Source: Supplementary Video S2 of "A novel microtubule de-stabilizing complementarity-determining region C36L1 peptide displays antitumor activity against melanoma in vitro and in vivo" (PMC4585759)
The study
The authors test C36L1, a synthetic 17-amino-acid peptide copied from an antibody light-chain CDR1, on cultured melanoma cells and in mice, and ask how it acts on the cells.

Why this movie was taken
It is part of the tests of mitochondrial function. Cells were pre-incubated with TMRE (red), a cationic dye that accumulates in mitochondria according to their membrane potential; the signal is brighter when the potential is high and dimmer when it falls. Two fields are stacked: top, labelled Control; bottom, labelled C36L1 (5 nmoles per 1,000 cells according to the methods). The text cites two such movies, for mouse (B16F10-Nex2) and human (A2058) melanoma cells; this one is probably B16F10-Nex2, but the caption does not say. The exact control medium is not stated for this movie. Live time-lapse fluorescence at 37 °C and 5% CO2; the methods give one image every 10 min. The printed clock reads 1h in the first usable frame and 6h in the last. No scale bar.

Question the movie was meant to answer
Does the mitochondrial membrane potential of the cells differ over time between control and C36L1, and if so, how and when?

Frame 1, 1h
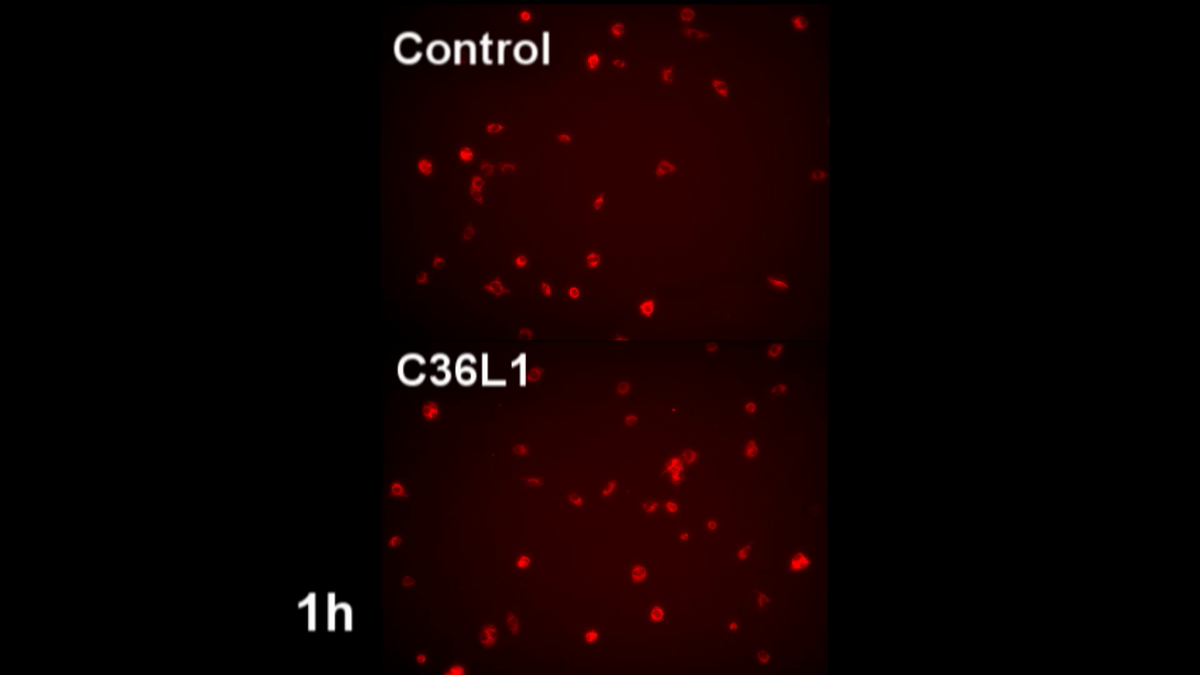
These melanoma cells, probably B16F10-Nex2, keep their mitochondria charged by pumping protons out across the inner membrane through the respiratory chain. The resulting potential, negative inside, drives ATP synthesis and protein import, and it also draws in cationic TMRE. If C36L1 disrupted respiration, uncoupled the inner membrane or opened permeability pores, the potential should collapse and TMRE should leak out; hyperpolarization would instead concentrate more dye, provided it is not loaded densely enough to self-quench.

At 1h the mitochondria are polarized in both populations: nearly every visible cell holds TMRE well above background, in a ring or crescent around a dark nucleus, as expected for perinuclear mitochondria. Individual organelles are not resolved. Cells vary widely within each field. Compact, round cells tend to be brightest, perhaps partly because their mitochondria are stacked in a thicker cell body, while some spread or spindle-shaped cells are dimmer, so brightness is not potential alone. The cells are sparse and mostly single, with a few small clusters, and both fields include rounded and elongated shapes.

I see no clear difference between control and C36L1 yet, so any early peptide effect is too small to stand out from this cell-to-cell variation. Cells that had already lost their potential could be missed, because only TMRE reveals them.

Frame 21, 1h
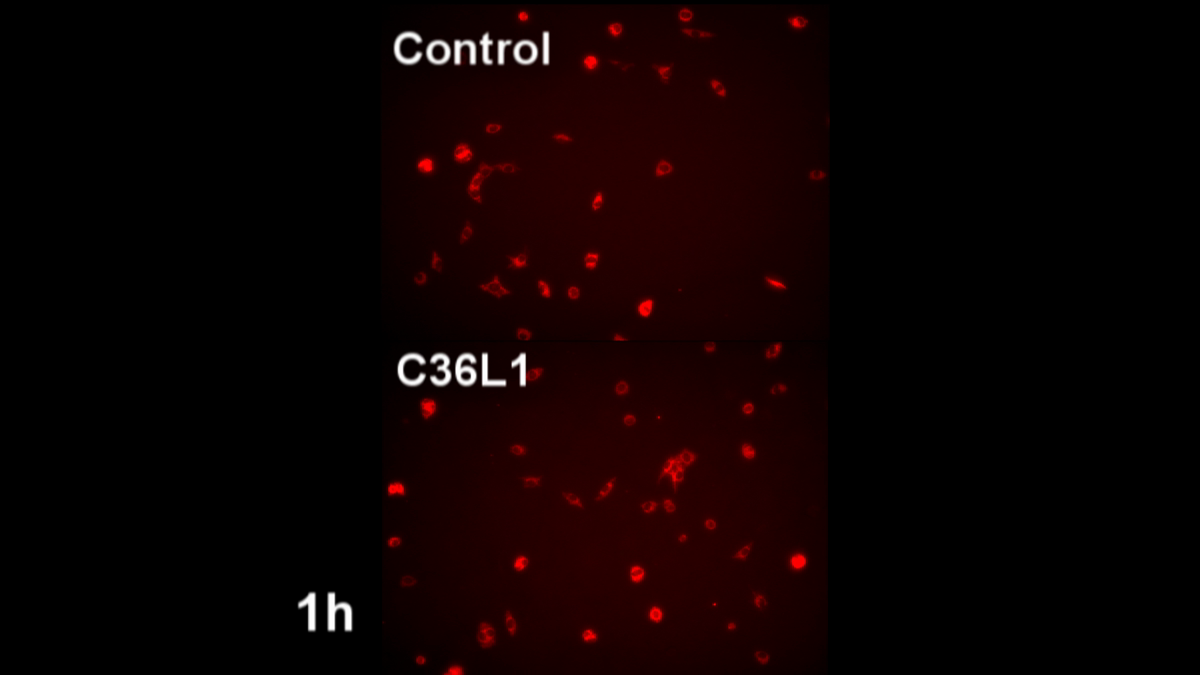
Mitochondria in both populations are taking up more TMRE while the cells remodel their shape. Summed cell signal rises by about a quarter in control and a fifth with C36L1, and the haze between cells darkens, so the cationic dye is probably still moving from the medium into charged mitochondria. Nothing here suggests early uncoupling or pore opening in the C36L1 field.

Both populations also remain motile. One compact control cell spreads into a star shape, and its TMRE changes from a bright ring to a fainter, more extended pattern, although its summed signal does not fall. Treated cells lengthen too, and the treated cluster puts out processes. Spreading thins the layer of mitochondria under each cell, so local dimming need not mean depolarization.

Conversely, a large treated cell and a control cell become compact, with more uniform, bright TMRE. Another treated cell rounds and resolves fairly quickly into two bright lobes. Rounding for mitosis, followed by division in the two-lobed cell, is possible, but without a DNA marker I cannot confirm it. Actin-dependent shape change appears intact with peptide so far.

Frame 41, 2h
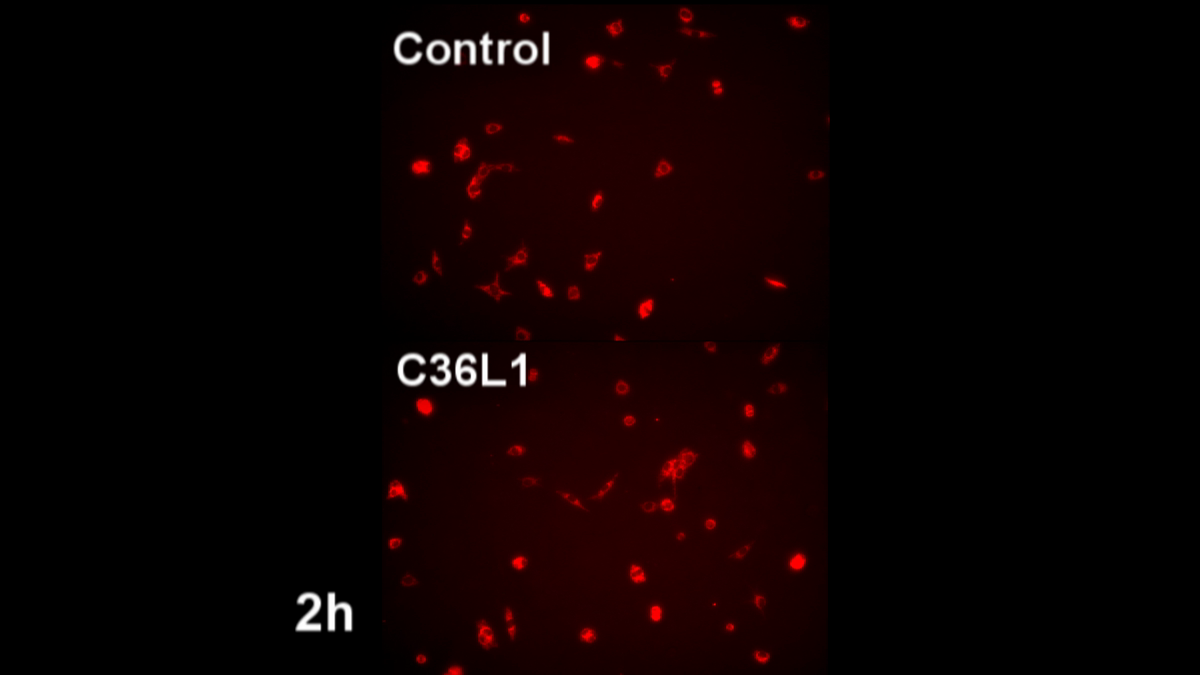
Mitochondria in both populations still hold and gain TMRE: summed cell signal rises by a further fifth or so in each, so any peptide effect on the population remains hidden. Individual cells gain by very different amounts, so a simple change in display gain cannot account for the rise; continued dye uptake or rising potential could.

Some cells change shape as if cycling. A control cell with a perinuclear ring contracts late in the interval and then resolves into two compact bright lobes, while a very bright control cell widens into a lobed body. With C36L1, a spindle-shaped cell near the top of the field rounds up, brightens and becomes two-lobed, then loses about half its TMRE within a few frames. This is the first clear single-cell loss; depolarization would explain it, since even its summed signal falls. Another treated cell becomes uniformly bright and elongates, and the earlier two-lobed cell flattens, with dark, probably nuclear, areas reappearing. Mitosis followed by re-spreading would explain these shapes, but without a DNA marker it remains a guess.

Adhesion and cytoskeletal remodelling also continue in both: control cells extend star-like arms, and two treated spindle cells draw out thin processes. One treated cell nearby dims, but a single cell could simply be flattening.

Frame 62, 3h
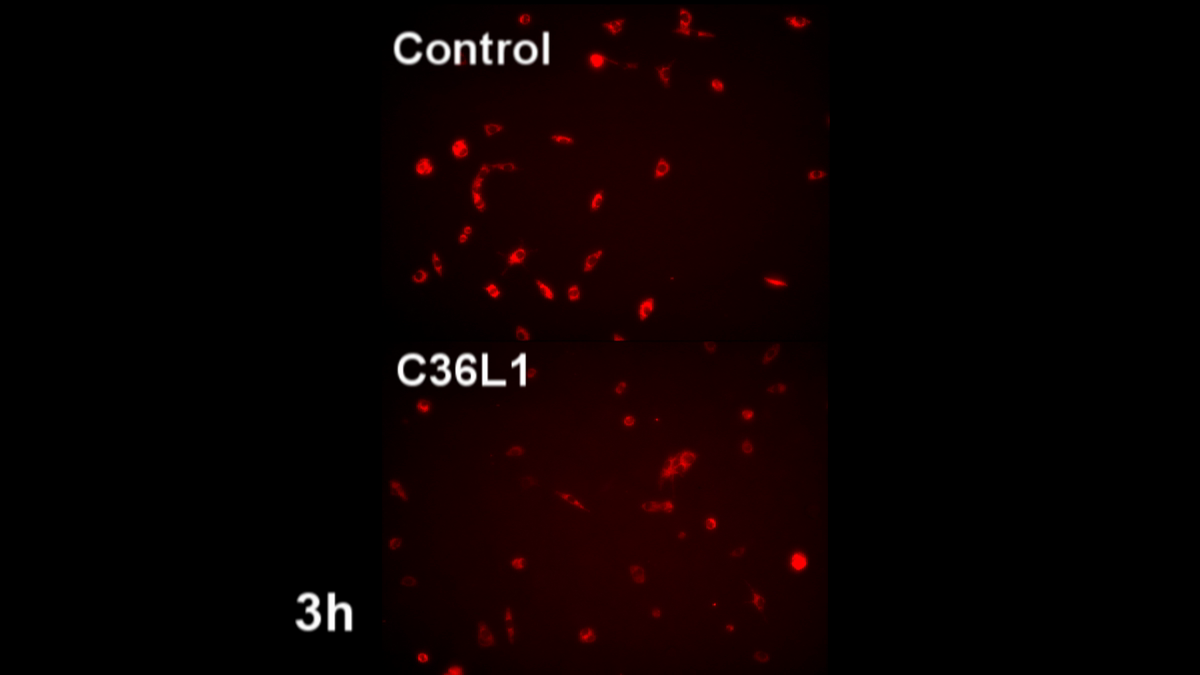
Mitochondria in many C36L1-treated cells are losing their potential while control cells keep theirs: this is the first clear divergence between the populations. The loss spreads while the clock still reads 2h, and by the end of the interval the treated cells' summed TMRE has fallen by almost half while control has risen by about a tenth. One compact treated cell loses more than half of its TMRE abruptly early in the interval. Others fade over several frames, including a ringed cell, and one of the two spindle cells, which nearly disappears while its neighbour stays visible. Some fade with little change in outline, so flattening alone is a poor explanation. The dim cell near the spindles keeps fading too, making depolarization likelier there than I suggested.

The loss is staggered: one large round treated cell and several small ones stay bright. That argues against uniform bleaching or focus drift, and suggests cells reach a failure threshold at different times. Respiratory failure, uncoupling, pore opening or plasma-membrane depolarization could each release the dye; TMRE alone cannot distinguish them.

Control cells stay charged through what looks like division: a small spindle cell rounds up and then, from one image to the next, becomes two equal bodies. The star-shaped cell retracts its arms into a compact, bright body, with thicker mitochondrial stacking probably contributing.

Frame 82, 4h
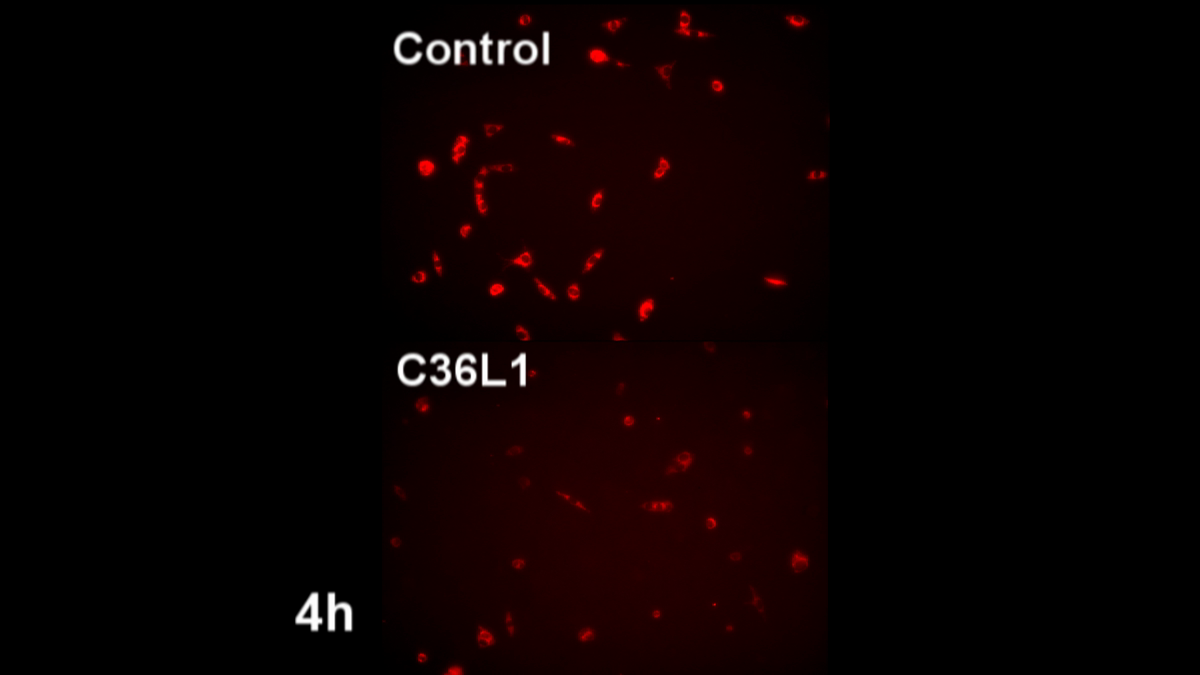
The treated population keeps losing mitochondrial potential, while control cells stay charged and active, so the divergence seen at 3h widens. With C36L1, the cluster loses TMRE gradually and several ringed cells fade toward background. The branched treated cell dims much faster, partway through the interval, then regains a little. Slow fading suggests progressive loss of proton-motive force; faster drops could reflect pore opening or failure of the plasma membrane, but TMRE cannot separate these.

The large round treated cell holds its signal until the very end, then dims abruptly and shows a dark, probably nuclear, area. Depolarization or re-spreading after rounding could explain this. The response is not uniform: the surviving spindle cell, with mitochondria on both sides of its nucleus, and some small ringed cells retain dye. One previously faint treated cell brightens by about half in summed signal, which contraction alone would explain poorly; partial repolarization is possible.

Control cells appear to divide. A ringed cell and the compact cell that had been star-shaped each round up, and each then becomes two equal bodies from one image to the next, with ring-like TMRE in the new bodies, as expected of daughters with their own nuclei. Both pairs then begin to draw together. Another large control cell elongates into bright lobes, and one becomes rounder.

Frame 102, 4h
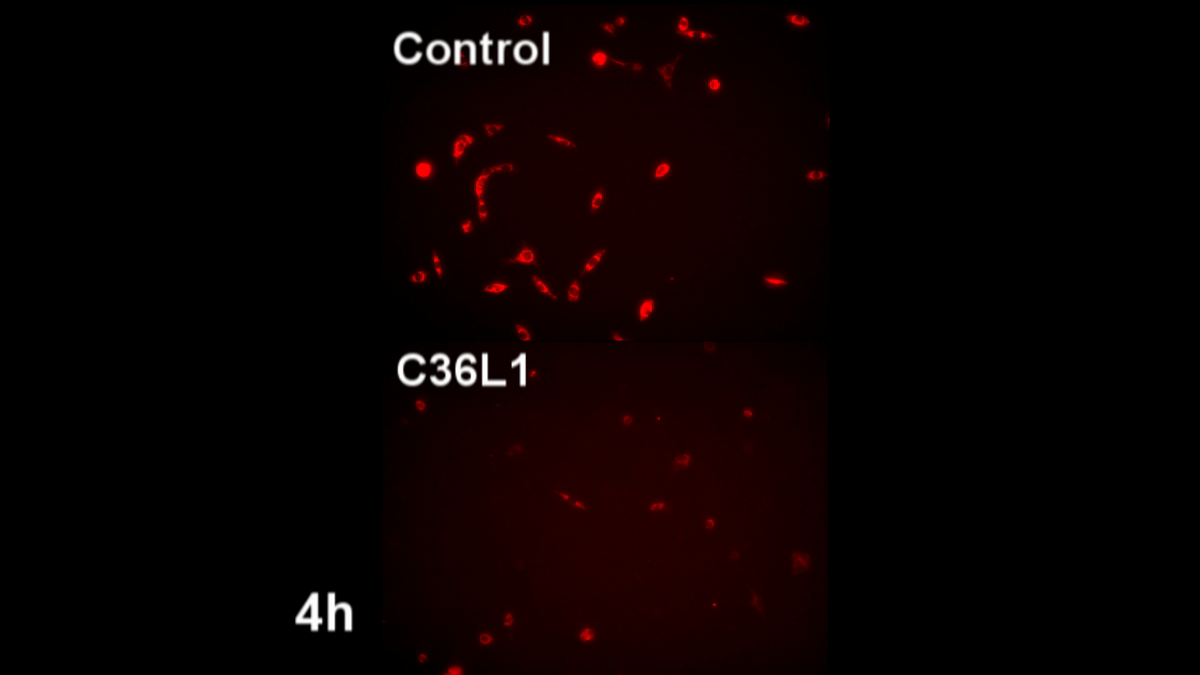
Loss of mitochondrial potential now dominates the C36L1 population: several faint cells fall to background TMRE, and cells detectable above background drop from about 27 to 16 of the original 32 or so. The large treated cell near the field edge holds most of its dye at first, then fades in the later part of the interval without much loss of spread area. The remaining cluster also dims, and a nearby multi-lobed group fades as its labelled area shrinks. One small compact cell, already dimmed, loses its remaining dye near the end. This staggered decline fits continuing failure of proton pumping or membrane integrity, but does not show whether the faded cells have died. A few cells resist: the surviving spindle cell keeps its dye, and one lower cell rounds up and stays bright.

Control cells stay charged while changing shape. The best evidence for division so far comes from a control cell near the field edge: it draws in its corners, rounds up, resolves into two bodies, and these move apart while one flattens and spreads. The two pairs that formed earlier instead close up, one into a compact oval and the other into a body that lengthens into a spindle. Daughters adhering and overlapping could do this, as could a cleavage furrow that regressed to leave one binucleate cell; TMRE cannot tell these apart. Other control cells round up with uniformly bright TMRE.

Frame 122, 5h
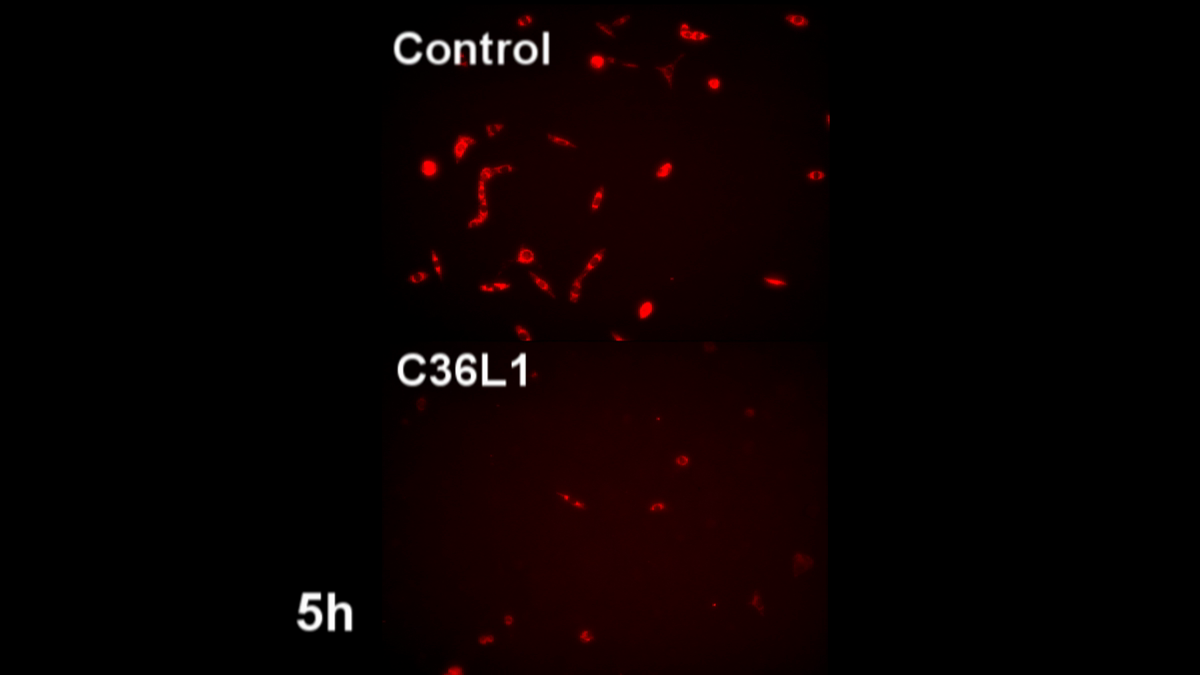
C36L1-treated cells keep depolarizing one by one, leaving only about a dozen with clear mitochondrial TMRE. Two small ringed cells fall to background quickly, one early and the other near mid-interval, while another near the field edge fades later and the large spread cell continues its slow decline. These separate timings again suggest cell-by-cell thresholds rather than uniform dye loss. Some cells still resist: the spindle cell holds its signal and even brightens slightly, and the last cell of the cluster contracts into a smaller, brighter ring. That cell must retain substantial potential, although thicker stacking could explain its brightening without repolarization. A ringed treated cell in the lower field rounds up and resolves into two lobes that stay joined, so a division attempt by a still-charged treated cell is possible.

Control mitochondria remain charged while the cells move and make contacts. A solitary cell joins the end of the chain, and two neighbours below become linked by an extended process. Within the chain, one cell briefly rounds and brightens, then resolves into adjacent bodies, and a ringed cell at the top of the field rounds up and becomes two-lobed; division is plausible in both. Continued motility alongside stable TMRE argues against general phototoxicity as the cause of the treated cells' loss, if both fields received equal illumination.

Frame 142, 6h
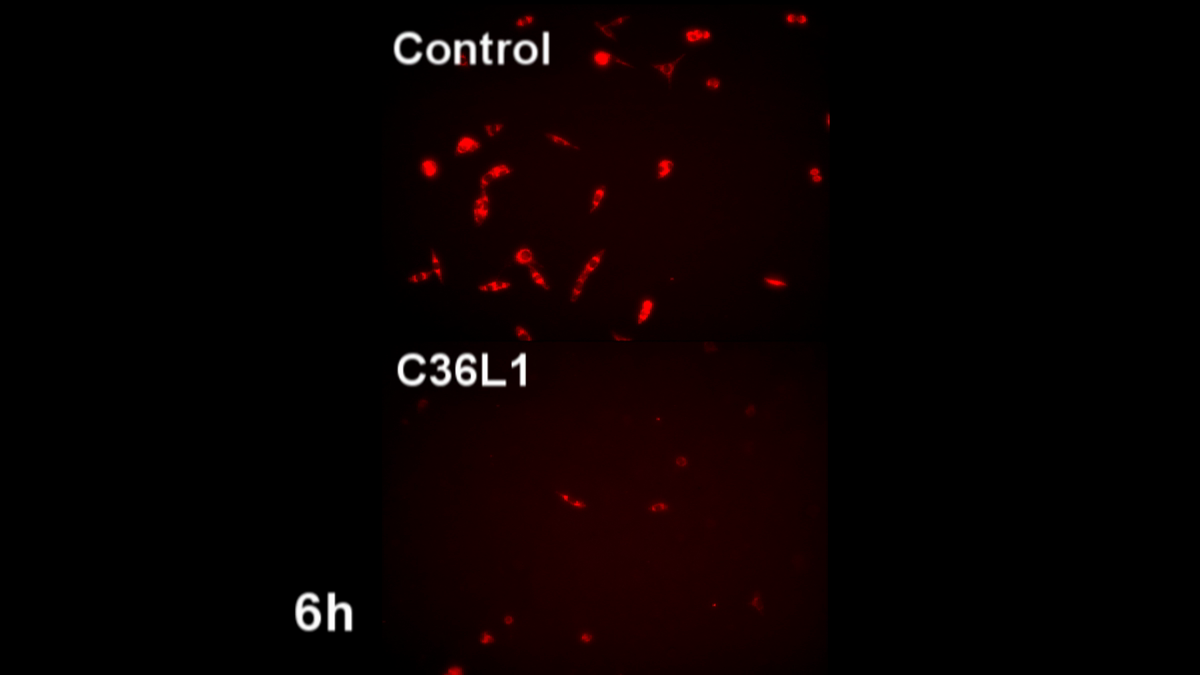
By 6h the two populations have fully diverged: almost all control cells keep their mitochondria charged and some apparently divide, while most C36L1-treated cells have lost detectable potential. The large spread treated cell, whose decline had been slow, drops to background from one image to the next early in the interval, perhaps through late pore opening or plasma-membrane failure. The upper ringed cell instead dims gradually. The spindle cell brightens by about a quarter and one lower cell brightens as it compacts, so the response stays incomplete. Loss of dye does not by itself show death.

Control cells add evidence for division. A bright oval cell splits abruptly into two similar rounded bodies, which stay paired and begin to close up and elongate. Two ringed cells near the field edge round up, then each resolves into two bodies, a sequence expected of mitosis and cytokinesis. I see no comparable new sequence among treated cells in this interval, though few remain visible to show one.

One control cell is an exception to the stable charge: after rounding up brightly it turns mottled and loses roughly a third of its TMRE. Failure of that one cell, or flattening with partial dye loss, would fit, and it shows that dimming is not exclusive to the peptide.

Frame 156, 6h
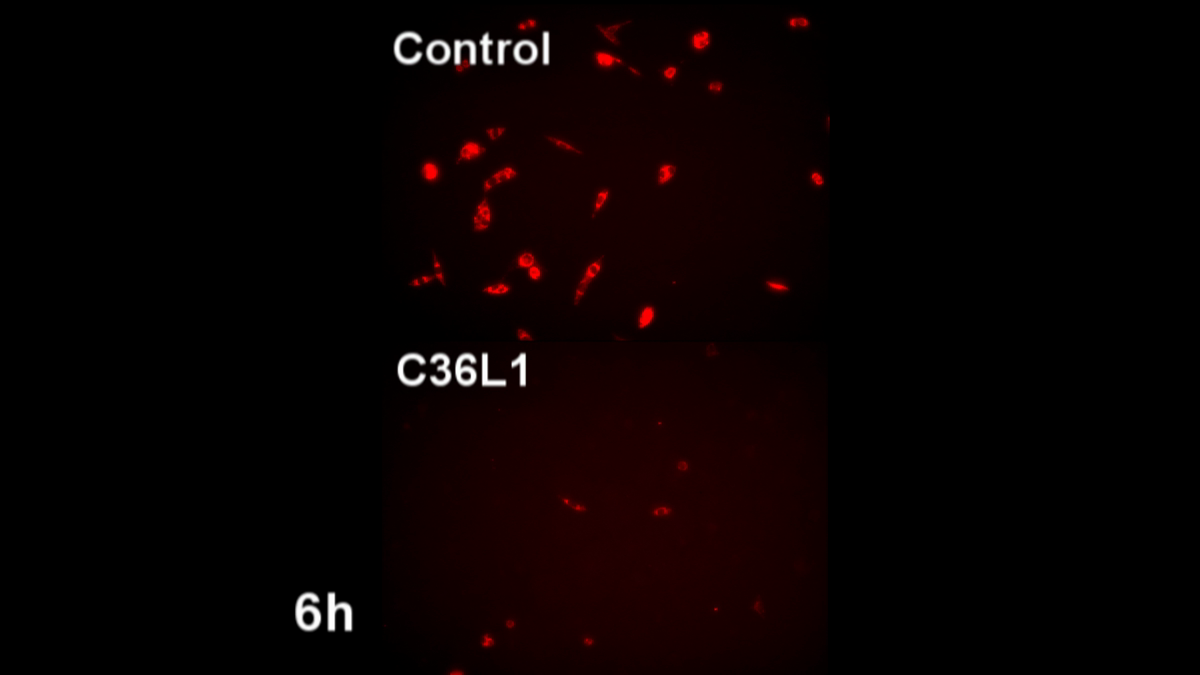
The C36L1 population ends the movie with only about eight cells holding clear mitochondrial potential, and they no longer behave alike. Two faint treated cells in the upper part of the field fade to background, a round cell in the lower field keeps fading, and the spindle cell, resistant for hours, loses about a third of its signal with its outline kept. Others hold: a ringed cell and a small bilobed cell keep their dye, and a compact lower cell gains some. So part of the minority is still depolarizing while part maintains its proton-motive force. The bright cell at the lower edge is drifting out of view, so its shrinking signal is not dye loss.

Control mitochondria stay charged through strong shape changes. A spindle cell steadily withdraws its processes and rounds up against its ringed neighbour, and a star-shaped cell pulls in its arms late, probably by actomyosin contraction or mitotic rounding.

The bodies that had just separated from the bright oval control cell close up into one smooth oval, and the pair at the field edge also draws together. This repeats what earlier control pairs did after an abrupt split. Daughters re-adhering and overlapping as they spread would fit, and so would furrow regression to a binucleate cell, so the splits look like real division attempts whose completion is uncertain.

